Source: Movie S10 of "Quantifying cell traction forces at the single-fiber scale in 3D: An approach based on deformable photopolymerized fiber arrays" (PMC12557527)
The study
The authors print arrays of suspended, deformable fibers by two-photon polymerization, coat them with fluorescent fibronectin, and compute the forces of cells in 3D from how the fibers bend.

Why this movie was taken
It is one of a set varying cell type, fiber stiffness and spacing. Here, a human umbilical vein endothelial cell (HUVEC, Lifeact-GFP) is on two orthogonal layers of soft fibers (exposure 600 µs, 3.5 nN/µm at midpoint, 80 µm long), 5 µm apart laterally; layers are 10 µm apart in z. These are reconstructions, not raw images: cyan is the segmented cell. Left half: fibers coloured by deflection (0-10.5 µm) from the straight line between their ends. Right half: computed force density (0-5.25 nN/µm), allowed only where cell and fibers intersect; forces along the fiber axis are not measured. Each half has a small maximum projection (outer side), a larger top view and a side view below. Bottom plot: contractility (sum of forces, nN) over time. Total 15 h; frame interval not given.

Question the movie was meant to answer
How do cell shape, fiber deflection, force location and total contractility vary over time on this array?

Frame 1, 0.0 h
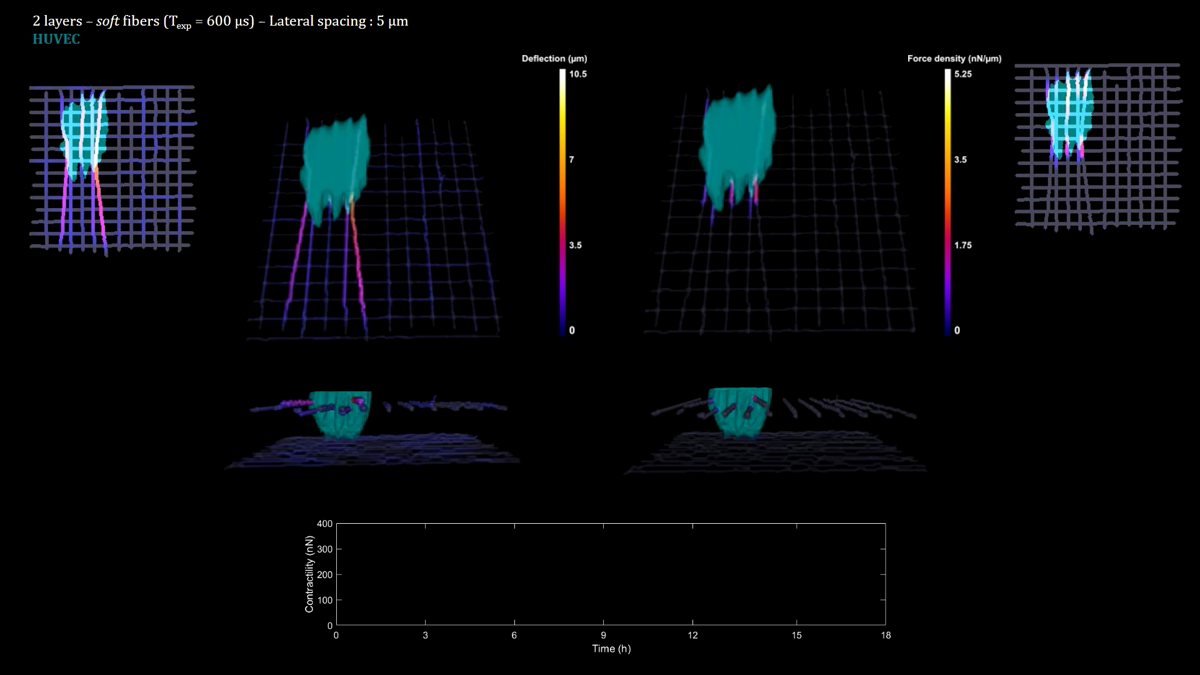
A single endothelial cell hangs in a scaffold of fibronectin-coated fibers, which its integrins can grip. Known from other work, actin filaments labelled by Lifeact are pulled by myosin II, and focal adhesions pass that tension to the matrix. Each suspended fiber bends sideways under the pull, so its bend reports the force. Soft fibers yield readily, and the movie asks how the cell reshapes, where it pulls and how total contractility varies over 15 h.

The cell is already attached, spread and contracting. It spans several neighbouring parallel fibers near one end of the array, is elongated along them, and sends short finger-like extensions along or beside them, suggesting contact guidance. The side view shows its body engulfing upper-layer fibers and reaching down to the lower layer. The outer gripped fibers converge on the cell, with deflection of roughly 3-6 µm just outside its edge, so it is drawing them together across its width. Lower-layer fibers are barely bent where visible. Visible force is strongest around the extensions, about 2 nN/µm, although the opaque cell body hides much of its interior. Pull along the fibers, probably substantial in such an elongated cell, goes unmeasured. The contractility plot is still empty, so no trend can be read.

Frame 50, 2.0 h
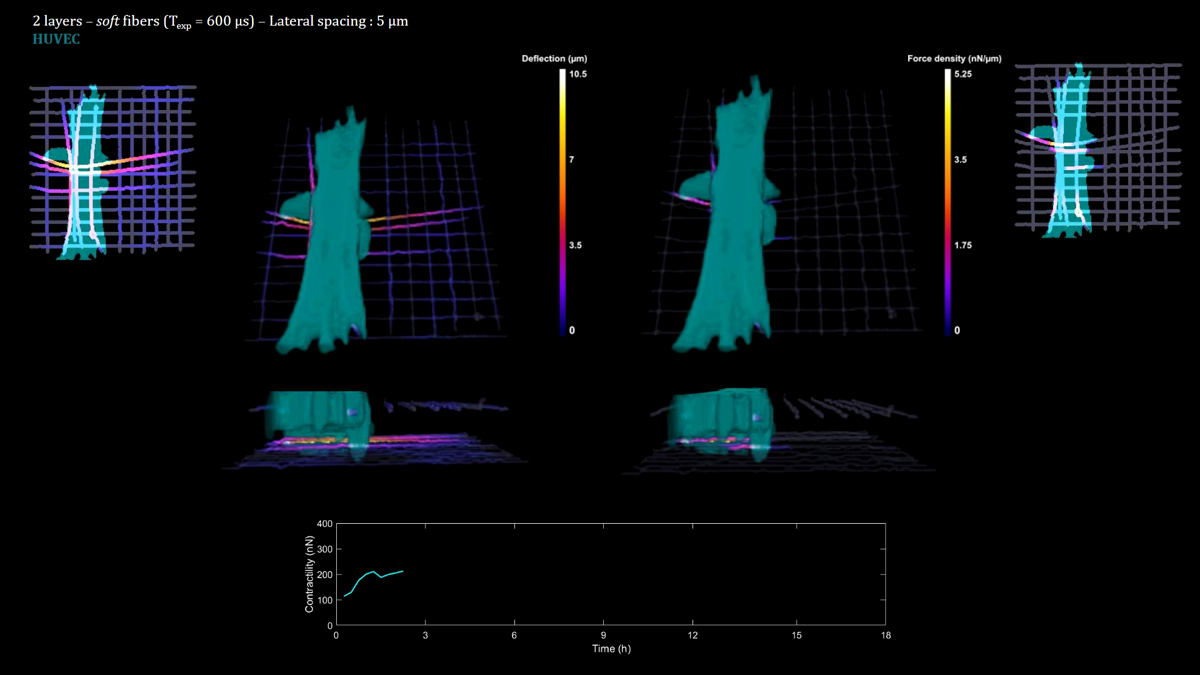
The cell has grown from a clump on one layer into a bridge between two, recruiting more fibers to pull on. It first sends a narrow protrusion along an upper fiber, and the body elongates behind it until it spans nearly the full array by 2.0 h, fitting contact guidance. By about 1 h it also grips crossing fibers below; the earlier deep contact was evidently not yet bearing much load. Side lobes and a brief arm along a lower fiber follow, the arm largely withdrawing by 2.0 h, so protrusions are being tested and dropped.

Lower fibers now bend by roughly 7 µm or more. They first bow toward the cell's original end, then toward its newly extended end, so the pull reverses, probably as adhesions and actomyosin reorganise.

Contractility climbs from about 115 to 210 nN by roughly 1.2 h, then holds near 200 despite further elongation. New adhesions probably add force at first, while later spreading mainly redistributes it or adds unmeasured axial pull.

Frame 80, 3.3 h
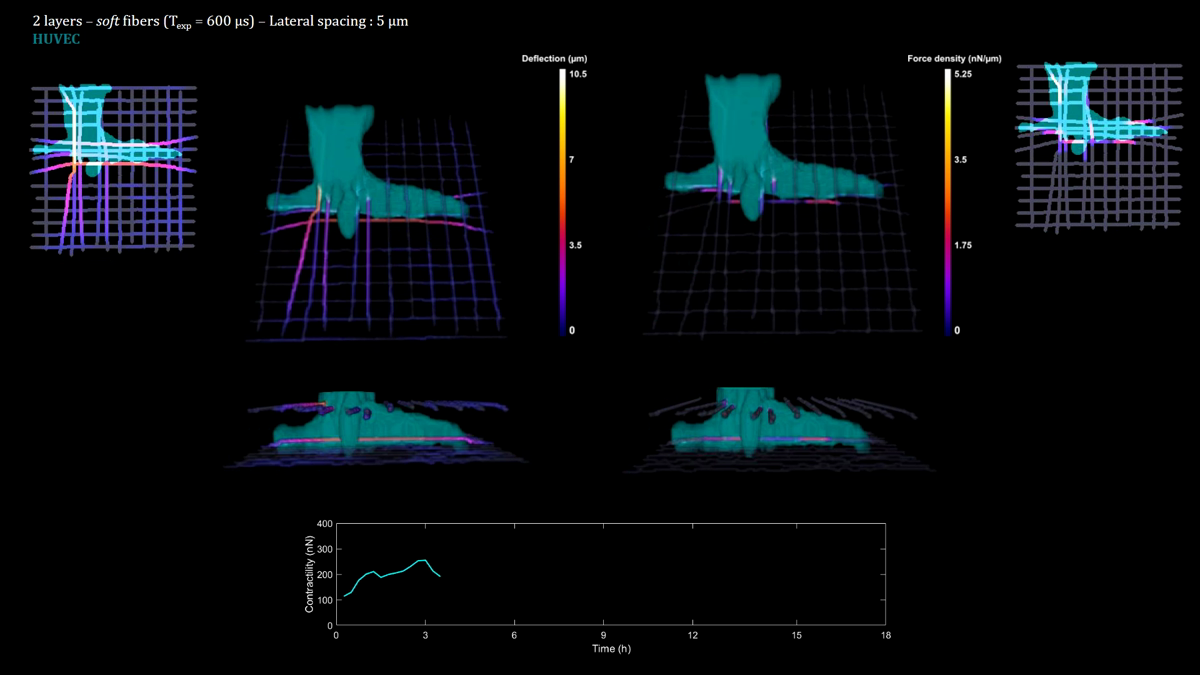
The cell is migrating back and forth along the upper fibers and twice reaches out along the crossing layer. It first releases its original end, gathers at the newer one and spreads a broad sheet along lower fibers on one flank (2.3-2.8 h). It then sends a thin protrusion back along a strongly bent upper fiber and briefly spans the array again, before the newer end and the sheet let go and the body returns by 3.0 h. From there a side arm follows the lower fibers, lengthening quickly in both directions, farthest on the flank opposite the lost sheet, until the cell is T-shaped. This probably reflects competing fronts, with adhesions released at whichever end loses.

Lower fibers report the shifting pull. Several under the sheet bow toward the original end by 2.8 h, reversing the earlier bend, and by 3.3 h those beside the arm bend toward it from both sides, so the cell is pinching a second bundle at right angles to the first.

Contractility rises to about 255 nN near 3 h on the plot's clock, while the sheet holds several lower fibers. The first withdrawal shortens the cell meanwhile, so force does not simply track length. It falls to about 190 nN with the second release and turn, probably from lost adhesions, though more pull may now run along the lower fibers, unmeasured.

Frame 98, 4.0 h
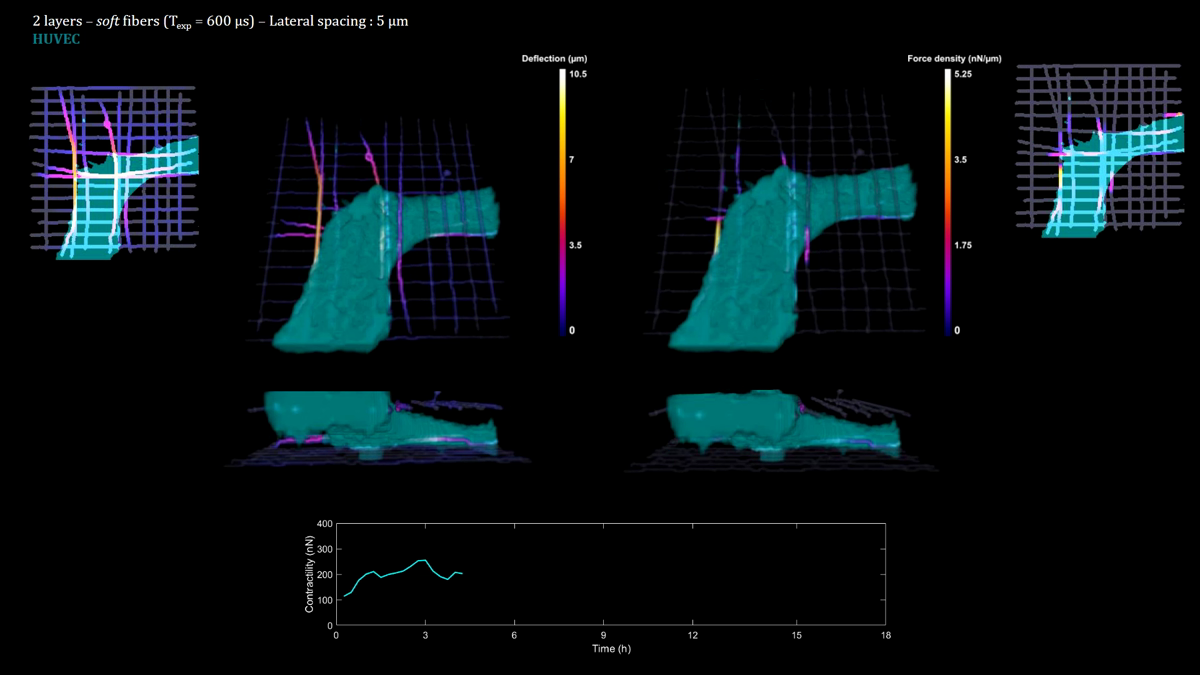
The cell reverses again along the upper fibers, this time keeping one arm anchored on the crossing layer. Slender extensions at its front first thicken into two prongs that follow separate upper fibers toward the far end. Within about half an hour of starting out they are replaced by one broad lobe reaching that end, probably as lamella fills the gap between them. Meanwhile the original end retracts and the shorter side arm withdraws, while the longer one stays, leaving the cell L-shaped. Its hold on two orthogonal fiber sets probably steadies it while adhesions turn over elsewhere.

The lobe now draws upper fibers inward across its width: one outer fiber bends roughly 7-8 µm, with force density near 4 nN/µm at the cell's edge. Weak force on fibers behind the body probably marks thin trailing attachments.

Contractility dips to about 180 nN, then recovers to about 205, fitting the earlier idea that release costs force until new grips load. The cell thus relocates most of its body with little net loss of tension.

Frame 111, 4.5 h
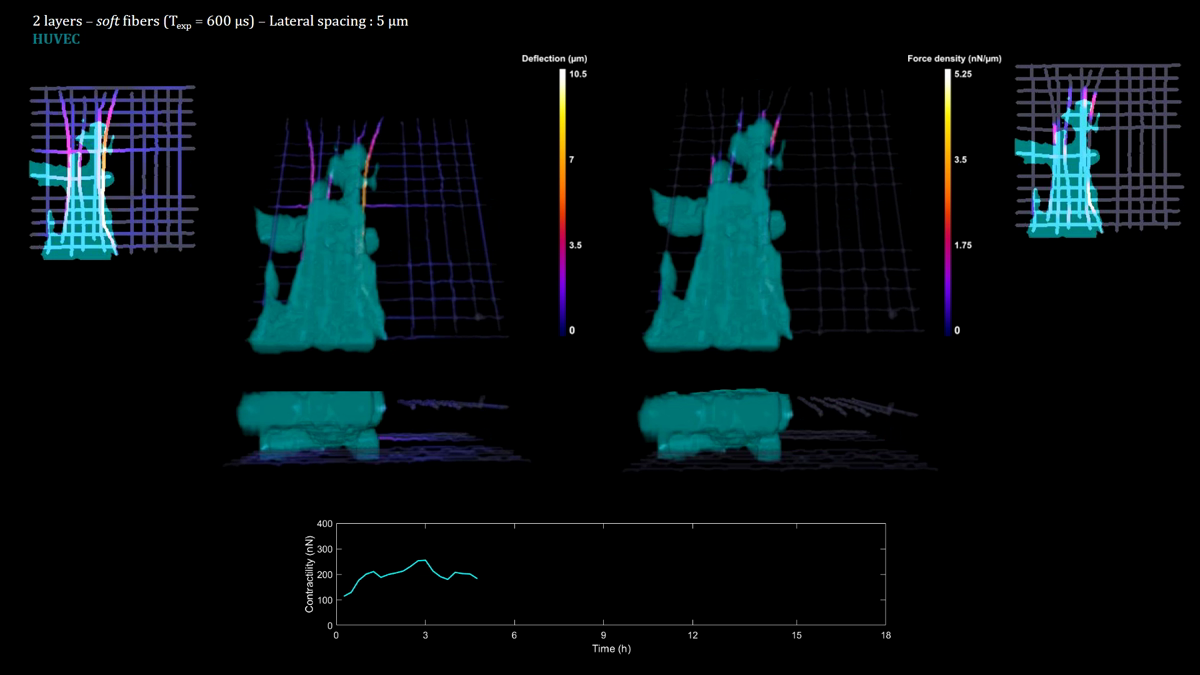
The cell abandons the arm it had held on the crossing layer and reverses once more, reaching back along the upper fibers toward its original end. The arm first narrows to a pointed tip at 4.3 h while the lower fibers beneath it largely straighten, so grip fails before the arm vanishes by 4.5 h. The hold I called steadying in the last note was therefore temporary.

The new front is ragged: two uneven prongs follow upper fibers, while a broad lobe follows the lower layer on the side opposite the lost arm. This probably reflects freed membrane and actin feeding competing fronts. The body narrows and draws upper fibers inward from both flanks. One on the former arm side bends about 7 µm, whereas fibers there had leaned toward the arm before.

Contractility holds near 200 nN as the arm weakens, then slips to about 185, again suggesting that young adhesions replace lost pull incompletely. Force at the prongs is only about 2 nN/µm.

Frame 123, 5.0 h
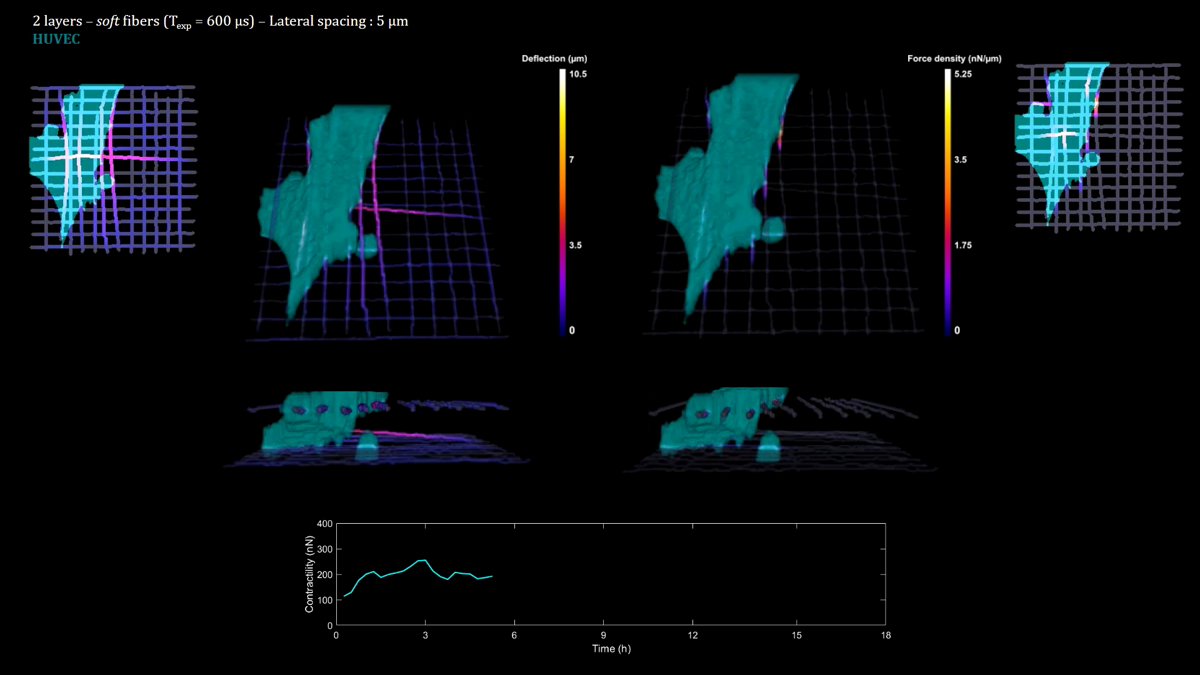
The cell wins its way back to the original end and then lets go of the opposite one. One of the two uneven prongs thickens and reaches the array edge by 4.8 h, while the separate extensions on the flank merge into a broad sheet, probably as lamella fills the gaps. The far end holds through 4.9 h, then retracts sharply by 5.0 h into a pointed tail, consistent with adhesions failing together under tension and one anchor persisting. The retraction exposes upper fibers running into the body, confirming that the cell wraps around them.

A lower fiber first bows toward the trailing end, then toward the new front, so the body drags crossing fibers along as the balance of pull shifts. A rounded piece about 5 µm across stays on lower fibers beside the body. A similar body appeared beside the cell at 0.5 h, and from 0.75 h the side view shows one on the cell's lower side, shifting with it until about 4 h. The cell has therefore probably carried a separate round body and now leaves it behind.

Contractility holds, edging from about 185 to 193 nN, while force at the front flank reaches roughly 4 nN/µm. Unlike earlier releases, this one costs no net force, probably because the front was already loaded.

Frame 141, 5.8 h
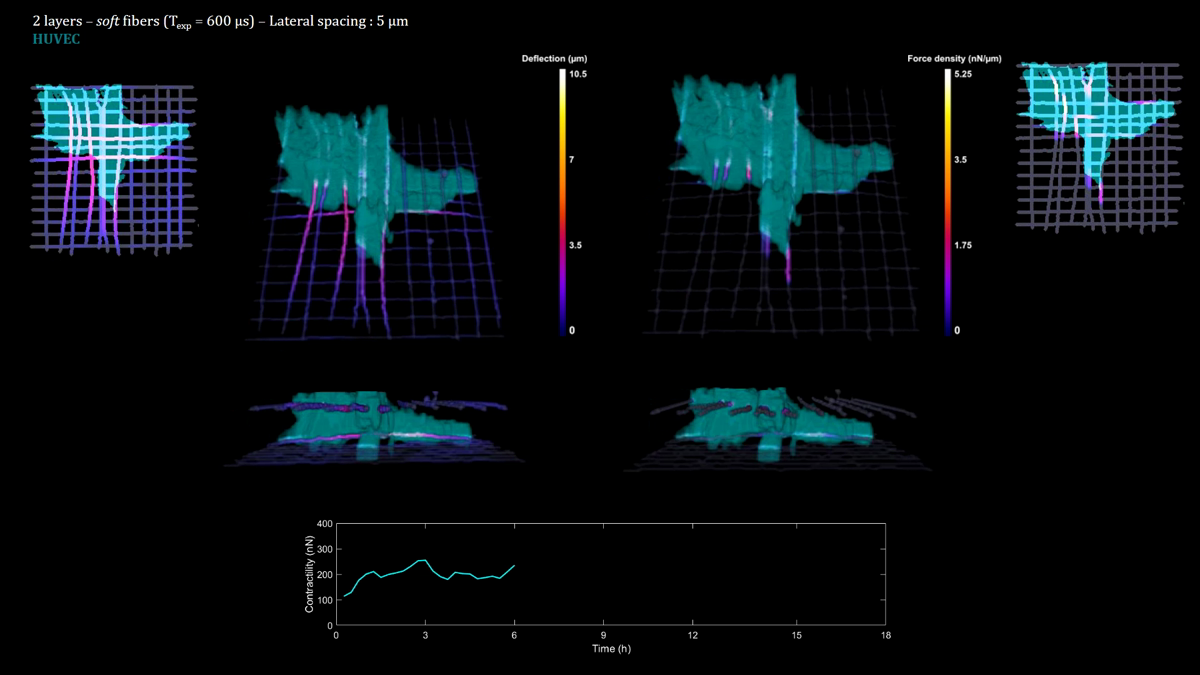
The cell draws in its remaining tail, then sends out two new fronts at right angles. By 5.3 h the tail is gone and the body is compact at the original end. A small lobe opposite the earlier flank sheet appears by 5.5 h. One reconstruction step later it is part of an arm along the lower layer that nearly reaches the array edge. A second prong follows upper fibers toward the abandoned end.

Such fast extension probably reuses membrane and actin from the retracted tail, guided by fibers the cell has held before. The prong now passes over the rounded piece, which the side view still shows unmoved at the lower fibers, so the cell has neither reabsorbed it nor picked it up again. A smaller piece seen beside it at 5.5 h is no longer separate and may have rejoined the prong.

Upper fibers slant inward beneath the body, and lower fibers bend strongly under the arm. Contractility rises from about 190 to 235 nN, probably as both fiber sets become loaded together. The 5.5 h value is less certain, because two fibers appear deflected even at their fixed ends, suggesting a tracing error.

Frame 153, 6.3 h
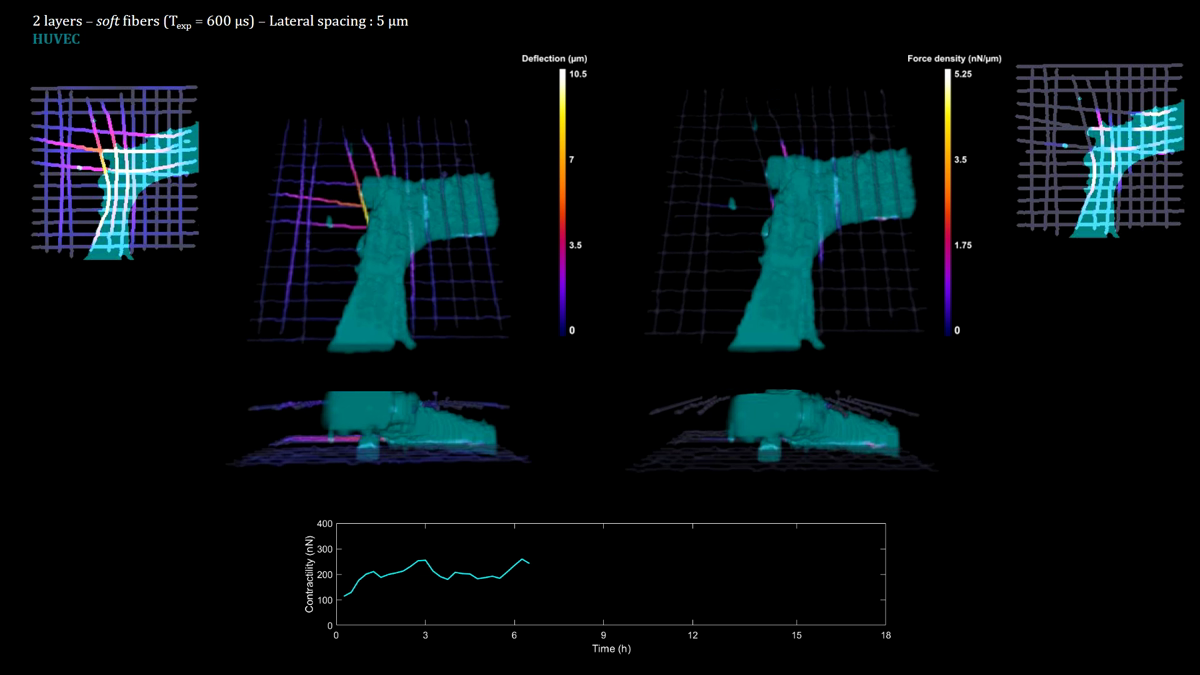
The cell commits to its two newest fronts and gives up first its old flank, then its original end. By 6.0 h the prong has run along the upper fibers to the opposite end, and the arm has broadened and reached the array edge. Meanwhile the flank sheet opposite the arm is drawn in, and the upper fibers it held largely straighten, so those grips truly let go. Between 6.2 and 6.3 h the original end retracts to the level of the arm, while the opposite front fans out, leaving the cell L-shaped again. A small remnant or tethered lobe stays on the lower fibers of the abandoned flank.

Upper fibers behind the body now slant toward it, one bending roughly 7-8 µm, and lower fibers are pulled inward where they meet the body.

Contractility reaches about 260 nN, with nearly 5 nN/µm at the arm's edge, then eases to about 245 as the end releases. As at 5.0 h, well-loaded fronts probably cushion the loss.

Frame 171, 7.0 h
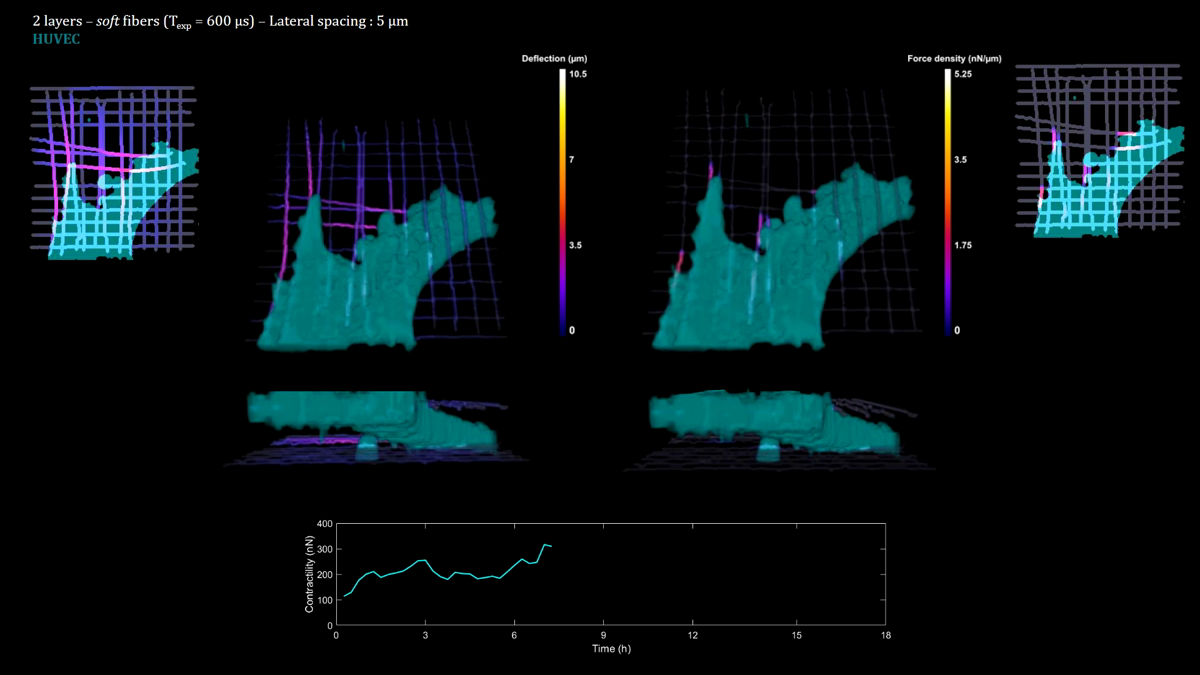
The cell turns the fan at its newer end into a second broad front, opposite its arm, and pulls harder than at any time so far. By 6.5 h the fan creeps sideways across the upper fibers. By 6.8 h it has sent a pointed prong back along an outer fiber, leaving a notch that largely fills by 7.0 h as the prong lengthens, probably lamella again bridging between guided tips. The corner near the arm draws back, and the arm becomes ragged and narrower but keeps its hold.

Contractility jumps from about 245 to 315 nN as the prong forms, with about 5 nN/µm in the notch, then stays near 310 nN. Meanwhile the most strongly bent visible fibers relax from roughly 7-8 to 4 µm. The cell therefore probably shares a larger total pull among more upper fibers, though its body hides many. Its straight edge at the array end may mark the support or the reconstruction limit, so additional grip there could go unmeasured.

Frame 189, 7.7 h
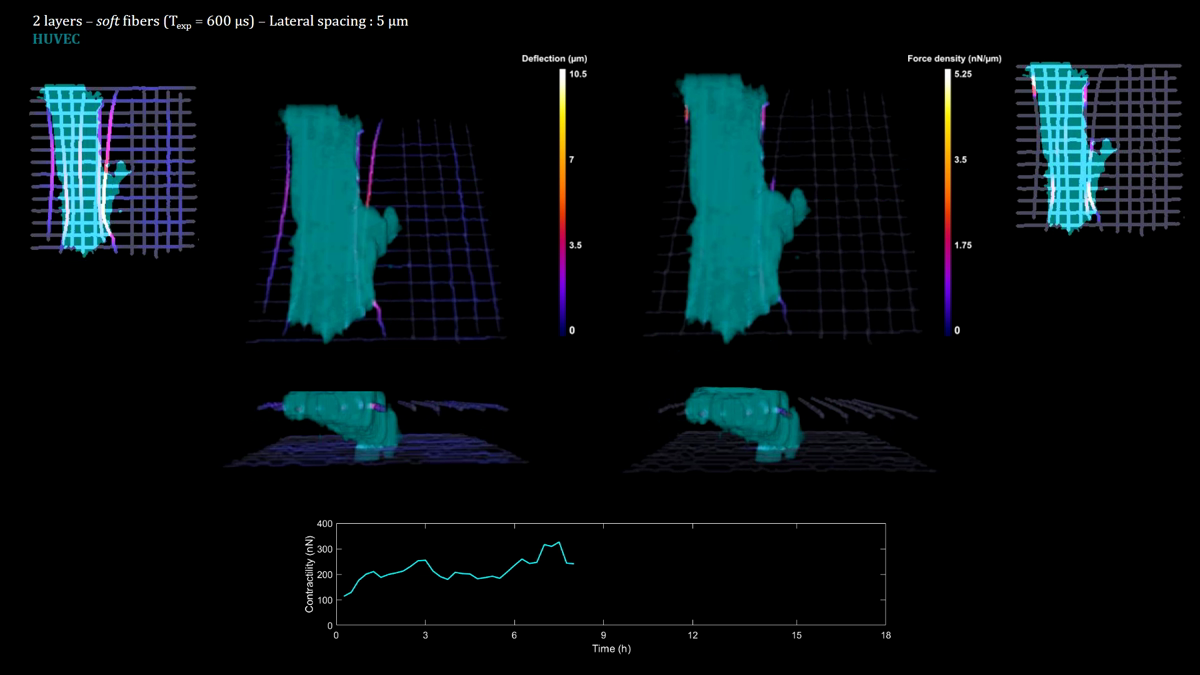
The cell reclaims its original end along the upper fibers and drops the arm on the crossing layer, going from a forked shape to a straight column aligned with one fiber set. The prong runs ahead as a narrow strip and reaches the original end by 7.5 h, then widens across several upper fibers by 7.7 h, probably as lamella fills in behind the guided tip.

The arm thins before it fails. At 7.5 h it still nearly reaches the array edge while lower fibers between it and the prong bow roughly 8 µm toward the newer end. By 7.7 h only a stub remains and those fibers are almost straight, so their load is released.

Contractility peaks near 325 nN, then drops to about 245 while the thinned arm is still attached. Its withdrawal costs almost nothing more, so many grips had probably unloaded beforehand, leaving the last pull concentrated on few fibers. Upper fibers on both flanks now bow inward, showing continued squeezing across the column; pull along it goes unmeasured.

